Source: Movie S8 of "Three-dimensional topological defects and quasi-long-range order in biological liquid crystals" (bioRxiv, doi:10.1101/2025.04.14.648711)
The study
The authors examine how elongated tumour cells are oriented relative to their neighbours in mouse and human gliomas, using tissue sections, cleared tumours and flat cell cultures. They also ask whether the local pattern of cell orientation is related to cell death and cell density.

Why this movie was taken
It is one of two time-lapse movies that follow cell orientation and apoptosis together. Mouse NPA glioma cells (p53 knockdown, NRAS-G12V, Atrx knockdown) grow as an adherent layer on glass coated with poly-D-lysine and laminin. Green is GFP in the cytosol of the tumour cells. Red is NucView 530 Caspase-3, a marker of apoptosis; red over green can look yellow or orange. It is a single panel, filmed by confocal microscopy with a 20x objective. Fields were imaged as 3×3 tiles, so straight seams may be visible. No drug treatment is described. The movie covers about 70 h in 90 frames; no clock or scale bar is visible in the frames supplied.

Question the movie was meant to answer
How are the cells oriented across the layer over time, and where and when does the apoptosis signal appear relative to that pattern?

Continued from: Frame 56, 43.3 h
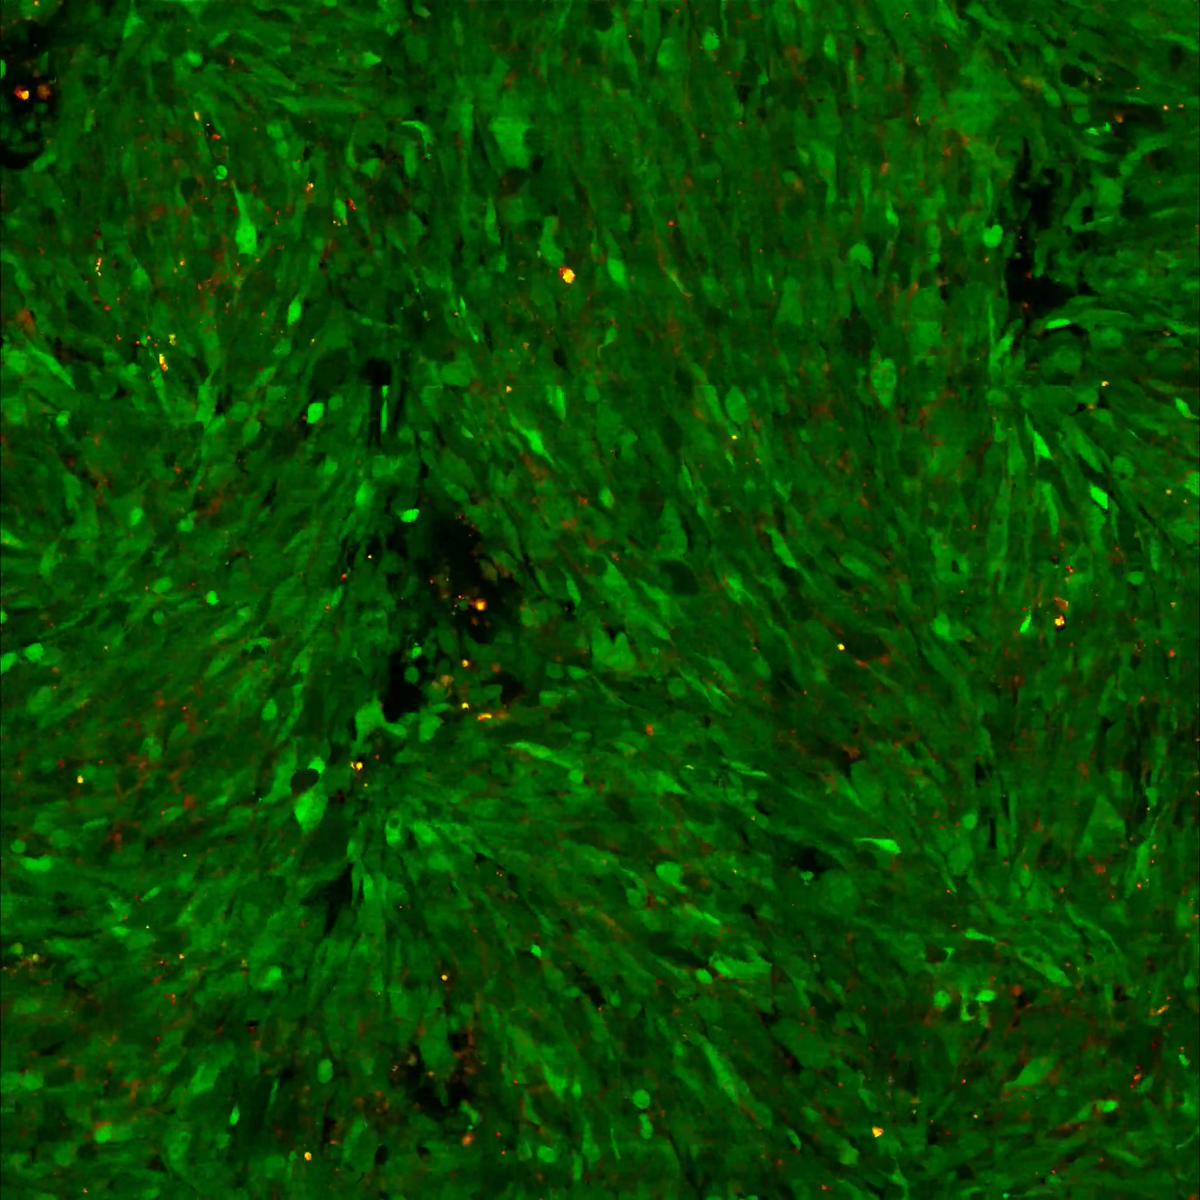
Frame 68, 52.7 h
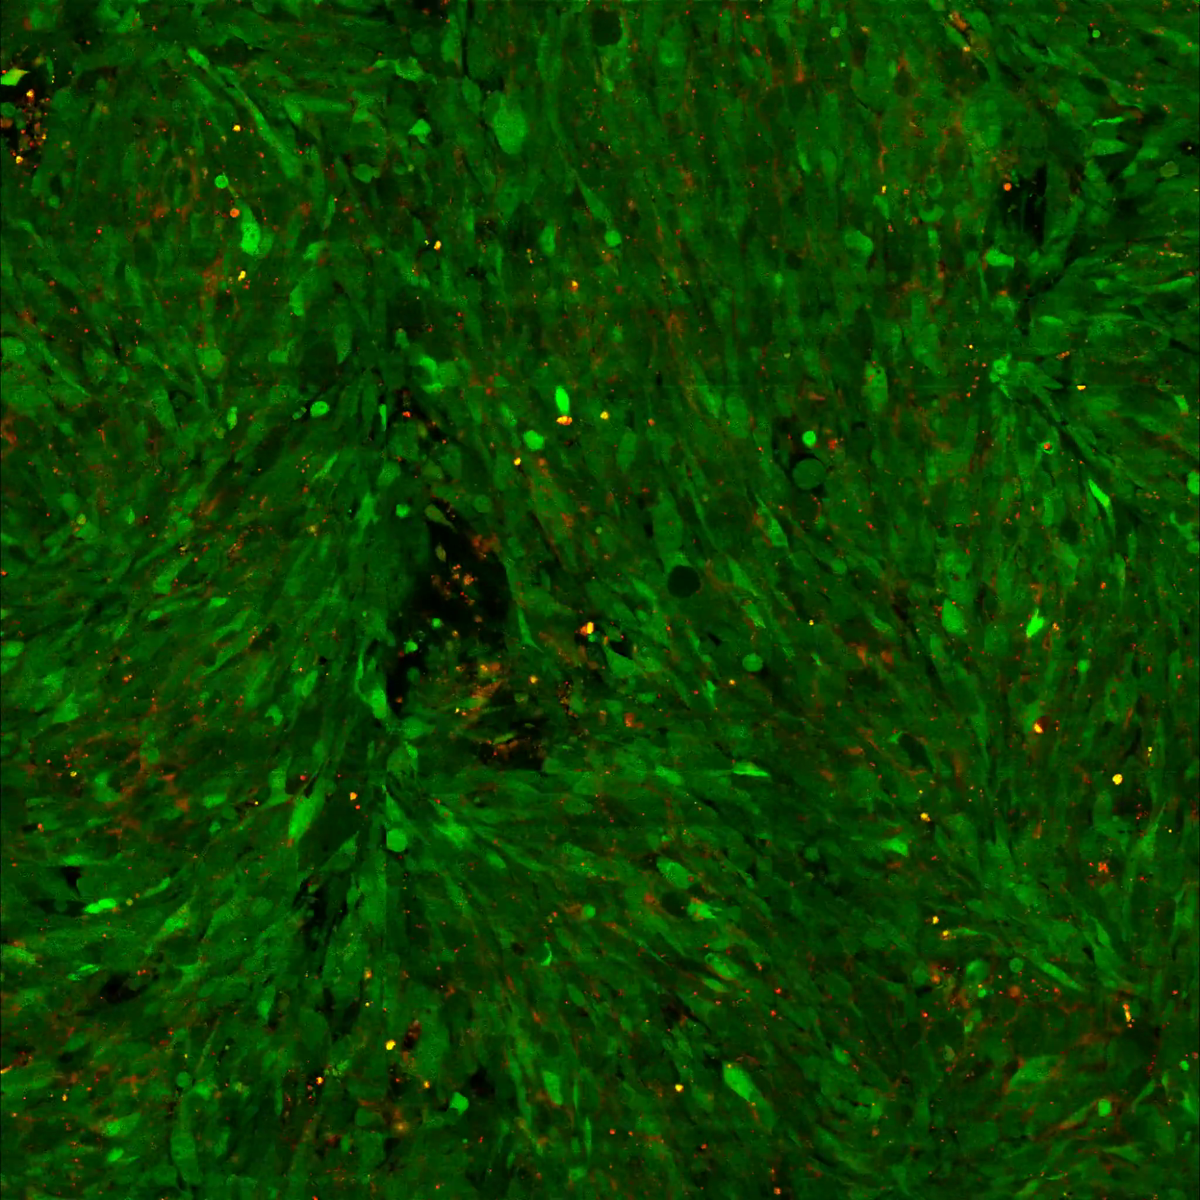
The glioma cells are now losing cover where caspase-3 signal is already gathering, beside the main debris patch just above the fan-like convergence. Below the patch, diffuse NucView-positive debris spreads among thinning cells, and by 51.1 h a new hole opens within it. To the right, a slit appears by 48.0 h with NucView along its rim, and a bright cluster marks it by 51.1 h. Unlike the earlier, mostly NucView-poor splits, local death or detachment probably helps open these gaps, with traction from neighbours widening them.

Inside the patch, large NucView clumps break into scattered specks, as expected of decaying apoptotic remnants. Cells meanwhile fill most of the lower debris hole and narrow the upper-right cleft, while the cleft below the fan widens, then partly refills.

The larger change is layer-wide. Compact NucView spots more than double by 52.7 h, including in aligned streams and the former whorl, and the left-edge cleft becomes crowded with them. Thread-like NucView signal also thickens between cells, perhaps as debris or stray dye accumulates. The packed upper stream's NucView body fades without leaving a hole. Death is thus densest near gaps but increasingly spread through the dense layer.

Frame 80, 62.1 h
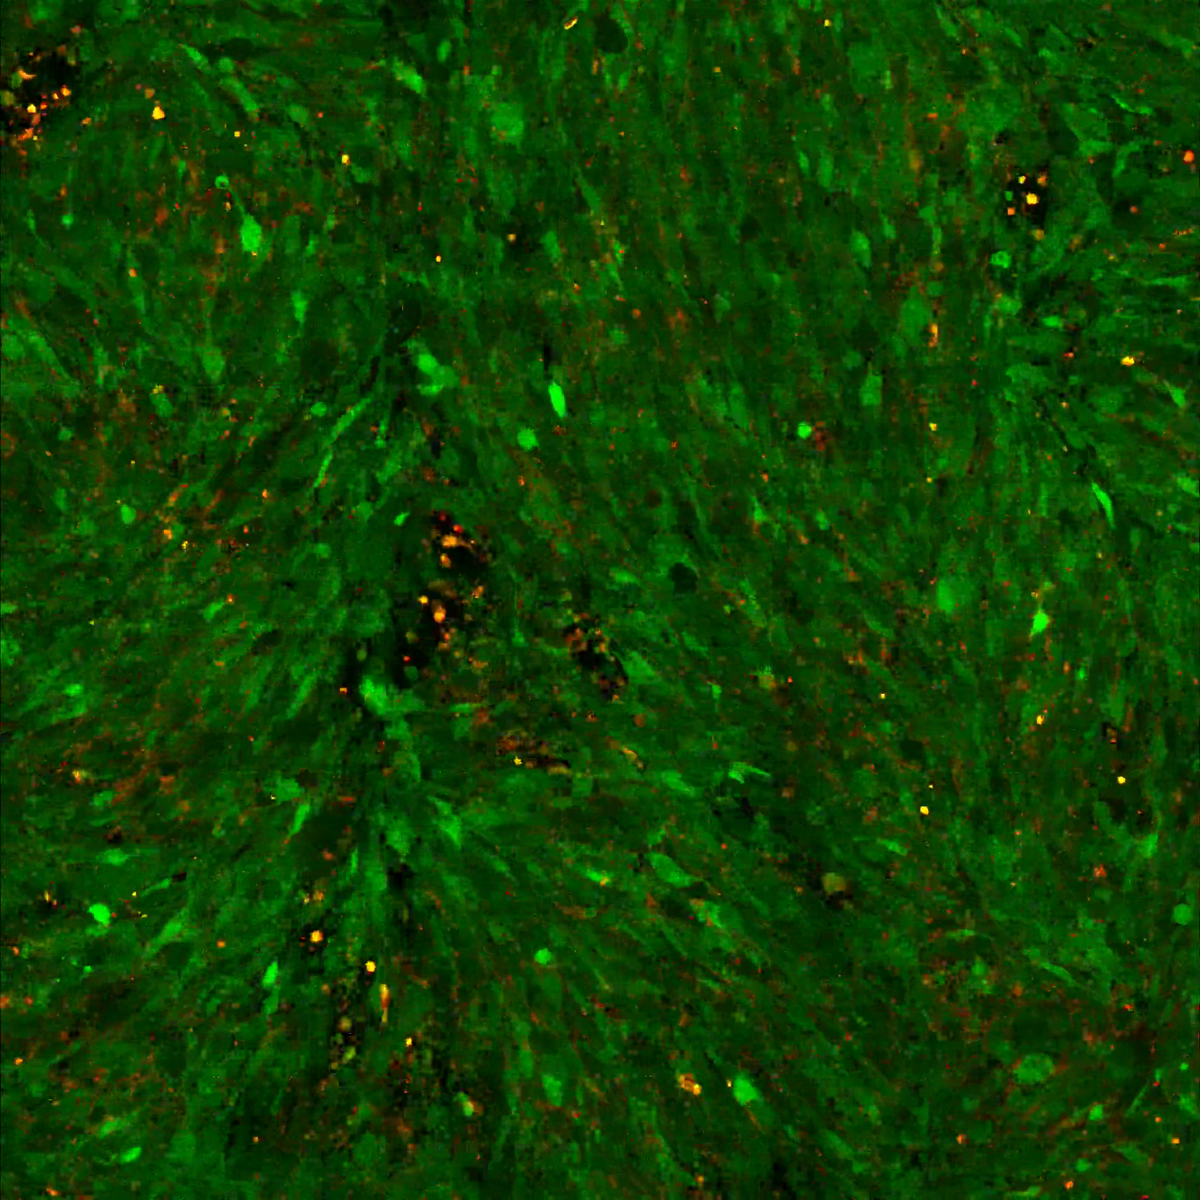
The glioma cells have largely stopped rearranging, while caspase-3 signal gathers in the remaining gaps. Movement that had been slowing since about 17 h becomes almost undetectable by 57–60 h, although video compression may hide small shifts, and the fan-like convergence keeps its radiating arms. Crowding has probably jammed the layer; declining cell health could also slow crawling.

In the upper-right cleft, open since 22.0 h with little NucView, a bright body appears by 55.8 h and several clumps fill the shrunken hole by 62.1 h. The cleft below the fan extends downward by 57.4 h, and bright NucView bodies become prominent in and beside it by 60.6–62.1 h. In both places the gap precedes most of the signal, so sparse cells may lose survival support, or debris may collect there. The left-edge cleft fills even more densely with NucView clumps.

The main patch narrows around brighter NucView clumps, whereas the slit to its right widens by 55.8 h as its bright cluster disperses. Across the layer, compact specks become somewhat fewer but larger bodies more numerous. NucView bodies still appear within aligned streams, so gaps are favoured but not exclusive sites.

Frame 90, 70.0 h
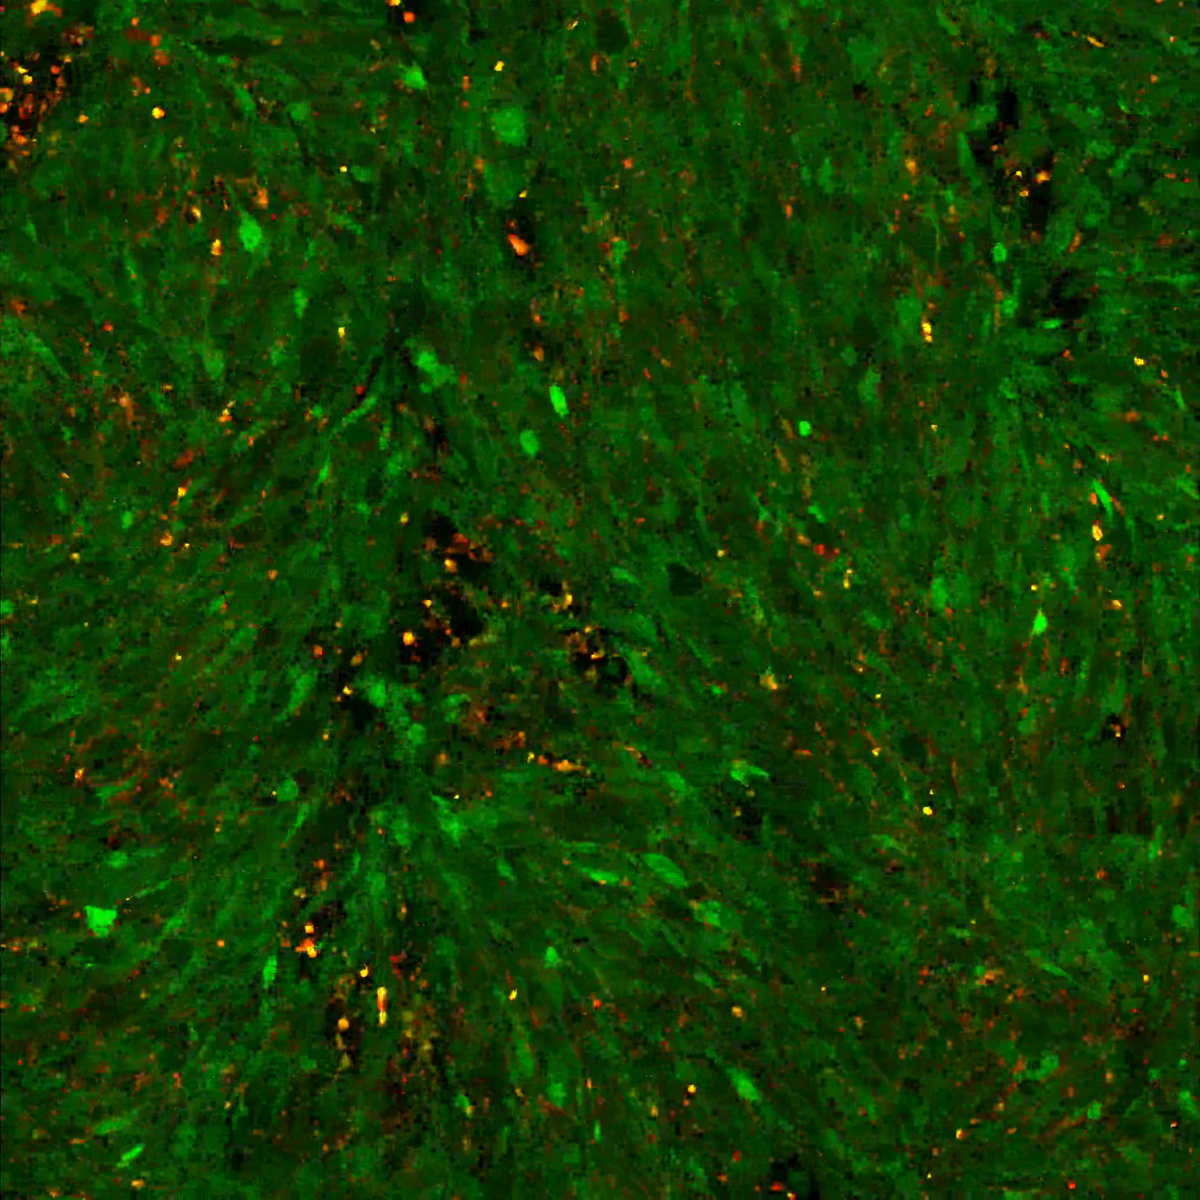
The glioma layer is now losing cells within a nearly frozen pattern, as caspase-3 activity spreads and new gaps fail to refill. GFP-bright cells and the fan-like convergence's radiating arms barely move. In the packed upper stream, a small NucView speck at 62.1 h becomes several bright bodies by 65.3 h, a hole opens around them by 66.1 h, and one large NucView body fills part of it by 68.4 h. Here death probably makes the gap, the reverse of the order seen in the clefts at 62.1 h, and jammed neighbours no longer close it as they did at 37.0 h.

At the fan's tip, NucView spots appear in the cell-poor notch by 66.1–67.6 h, and signal builds in the cleft below. The upper-right cleft, by contrast, extends mostly ahead of NucView by 70.0 h, suggesting retraction or detachment.

GFP dims only slightly, by about 5%, from declining health, cell loss or bleaching. NucView is still densest in the left-edge cleft and the debris patch, but it has become so widespread since 52.7 h that trefoil defects no longer carry more of it than equally covered places elsewhere. The earlier preference is therefore masked by late, general death and debris, and debris now also disturbs the local orientation reading.

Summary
The glioma cells behave like an active nematic: spindle-shaped neighbours align, crawl and pull on one another, and domains meet at mismatched boundaries. At 0 h a whorl, long streams and a fan-like convergence already existed, with almost no NucView signal. Caspase-3-positive specks appeared by 8.7 h and became widespread by 12.6 h, partly through a focus change at 11.8 h, without dissolving the streams. From 13.4 h cells split along weak boundaries, and gaps were widest at about 17–20 h. These repeatedly opened and were re-bridged, mostly with little NucView at their edges, so traction and crawling probably drove them.

As cells closed the clefts, compact NucView spots fell to about half between 22.0 and 33.0 h. By 37.0 h most clefts were covered, and the whorl, open at its lower side since about 25 h, was no longer a distinct circle. Compact spots then rose more than fourfold by 52.7 h, in dense streams as well as gaps, alongside thread-like signal between cells that may be debris or stray dye. Movement slowed gradually from about 17 h and almost stopped by 57–60 h, probably through crowding or declining health. By 70.0 h NucView was strongest in the left-edge cleft and debris patch, and new gaps no longer closed.

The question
Largely, with limits. Orientation was local and long-lasting: order rose slightly by about 17 h and then held. A comet (+1/2) defect at the fan's tip and a trefoil (-1/2) just above it, in what became the main debris patch, stayed within about two cell lengths of their places until about 50 h, after which debris made them hard to read.

Apoptosis signal came later and unevenly. From 11 to 37 h it was roughly three times denser around trefoil defects than away from defects, and about twice as dense as in places with equally sparse cells; before 24 h it was clearly depleted at comet defects. The companion NucView movie, analysed the same way, showed the same two trends. After 52 h the trefoil excess vanished as signal spread everywhere. Deaths within aligned cells, such as at 32.2–33.0 h, show that a defect is not required. Low density explains part of the trefoil excess. Debris lingering in gaps may explain more; only tracked deaths with nuclear density maps could tell.

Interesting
Gaps favoured trefoil defects: GFP cover there was about a third lower than elsewhere from 11 to 37 h in both movies, while comet defects stayed covered. Three streams pulling outward may tear a trefoil core. Confidence is moderate, because few defects were followed repeatedly; traction-force microscopy on micropatterned trefoils and comets, with and without myosin inhibition, could test it.

Neighbours left no lasting hole after deaths in the dense stream by 37.0 h, but a hole opening at 66.1 h in the upper stream stayed open. Jamming or failing health may block gap closure. Confidence is moderate, because these are single events; laser-ablating single cells early and late, with fresh medium or lower seeding density, would separate the causes.

A GFP-bright cell rounded from 37.0 h, burst at 39.3 h and left a small gap by 41.7 h without clear NucView. It may have died without caspase-3, or its nucleus left focus. Confidence is low; z-stacks with NucView, a membrane-permeability dye and caspase inhibition could distinguish these.

